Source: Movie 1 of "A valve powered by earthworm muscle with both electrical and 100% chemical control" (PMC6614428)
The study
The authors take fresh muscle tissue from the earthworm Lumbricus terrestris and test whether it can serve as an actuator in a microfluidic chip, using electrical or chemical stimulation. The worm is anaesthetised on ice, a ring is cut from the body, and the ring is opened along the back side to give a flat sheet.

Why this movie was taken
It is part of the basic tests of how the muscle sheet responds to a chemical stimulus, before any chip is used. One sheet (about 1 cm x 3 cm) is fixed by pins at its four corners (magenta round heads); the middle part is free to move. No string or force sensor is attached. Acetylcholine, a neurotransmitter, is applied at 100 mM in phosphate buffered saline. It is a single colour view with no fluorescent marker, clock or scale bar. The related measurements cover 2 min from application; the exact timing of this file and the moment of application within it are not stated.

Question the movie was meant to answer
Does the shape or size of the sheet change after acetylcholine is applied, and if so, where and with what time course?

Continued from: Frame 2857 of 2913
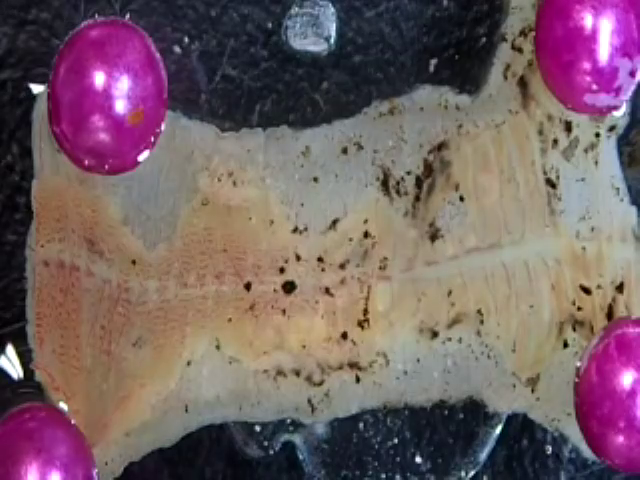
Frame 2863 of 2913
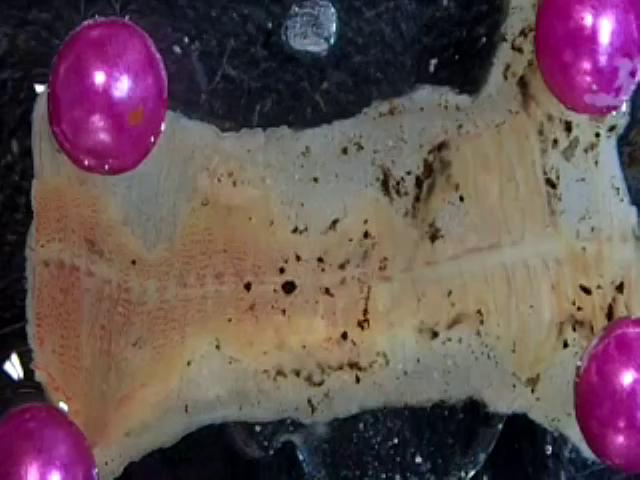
The muscle sheet holds its shape over these six frames, with neither the circular nor the longitudinal layer visibly shortening or relaxing. The large midline speck, the landmarks to its right, the free left end and both margins all keep their places, and the seam keeps its bend toward the lower side.

This is what the slow creep of the previous interval predicts, since less than a percent of sheet length over some 200 frames would be undetectable here. It therefore shows only that no fast twitch or sudden release occurs, not that the creep has ended. Fibres holding tension under lingering acetylcholine and slack fibres with nothing to stretch them back would look the same.

The ribs near the right pins and the capillary-like stippling at the left end look softer but stay in register, which is probably a change in image sharpness rather than in segment spacing or blood content.

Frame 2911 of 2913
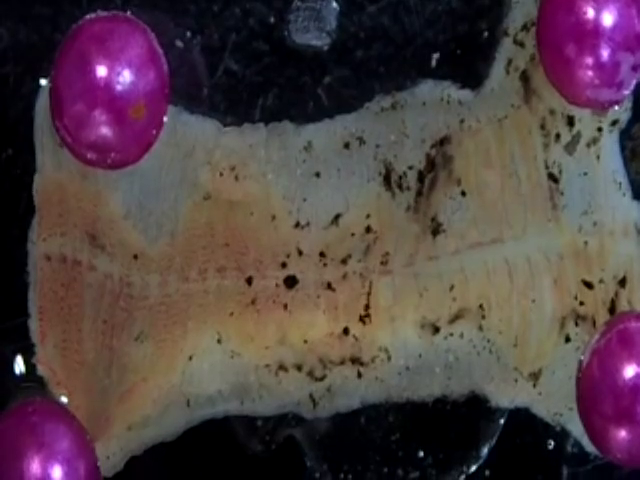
The muscle sheet ends the movie holding its shape, with no visible shortening or relaxation in either layer. Near the end the large midline speck, the seam landmarks, the free left end and both margins all shift together with the pins. This is therefore movement of the dish or camera rather than contraction, and spacing within the tissue is unchanged.

The seam keeps its bend toward the lower side and the ribs near the right pins keep their spacing, so the lopsided circular pull persists without recoil; little of the earlier stretch of these right-hand segments is left. Any creep as slow as before would be too small to see over 48 frames.

Across the movie, early outline narrowing, mostly edge curling, gave way to a left-to-right wave of longitudinal shortening with real inner narrowing, then to weaker, slower exchanges between the layers. That course fits waning responsiveness to acetylcholine, probably through desensitisation or fatigue, but balanced tone remains possible. Without a force reading or a washout, the final shape cannot separate held tension from slack fibres.

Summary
Earthworm body wall pairs circular muscle, which narrows the body, with longitudinal muscle, which shortens it; acetylcholine normally excites both. Opening the ring removes the hydrostatic skeleton, so the layers pull directly on each other and the pins. No clock is shown, so times are frame numbers.

The sheet rested until liquid, probably acetylcholine, swept over it between frames 71 and 76. From about 91 its outline narrowed rapidly, slowing smoothly to a minimum near 150–200, almost entirely because its rims curled; the middle lengthened meanwhile. A wave of longitudinal shortening then crossed the sheet from the left end (about 226) through mid-sheet (about 305) to the right-hand segments (about 350), each region being stretched before it shortened. Inner tissue narrowed with it, then broadened again by 553. Curled margins opened from about 650 as inner circular shortening began, reaching its limit by about 1057. A weak, reversible left-sided contraction followed (about 1120–1360). Strong longitudinal shortening resumed near 1600, and circular shortening between about 1850 and 2059. Exchanges then weakened to slow creep, and the sheet ended without regaining its starting shape. Waning responsiveness fits, but slack fibres and sustained tone would look alike.

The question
Partly answered. The shape clearly changes after the liquid arrives: by frames 150–200 the central outline is roughly 36–40% narrower, yet tissue between inner specks on either side of the seam is slightly wider than at rest. Inner tissue first narrows substantially between about 230 and 350, by roughly a quarter from rest. Near the end the outline is still about 11–18% narrower and the inner tissue about 26–32% narrower. Change is therefore greatest in the free middle, fast at first, then regional and slow. Overall length changes by only a few percent because the pins hold the corners. The movie does not show that acetylcholine caused this: the application is inferred, no saline-only control appears, and curling prevents outline area from measuring contraction. Exact timing and force are unknown.

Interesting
1. Longitudinal shortening moved from left to right (about 226–350), with a weak, slower repeat late (about 2270–2800). The first sequence is clear, its cause is not: delayed drug access, surviving nerve cord activity or recoil are possible. Apply the drug from the opposite end, remove the cord, or block nerve conduction.

2. Outline and inner strain disagree, often in sign: the outline narrowed while inner tissue widened (91–150, 351–553), and inner tissue narrowed while margins opened (650–1057). Rim curling is very likely, and contracting tissue may turn the rim outward, which is less certain. Side-view imaging with surface markers, or optical coherence tomography, would separate bending from shortening.

3. Strong activity resumed near 1600, after a long weak phase, making complete desensitisation unlikely. Residual nerve activity, lingering receptor activation or released elastic tension could explain it; confidence in any one is low. Record force and calcium through washout and reapplication, with saline and receptor-antagonist controls.

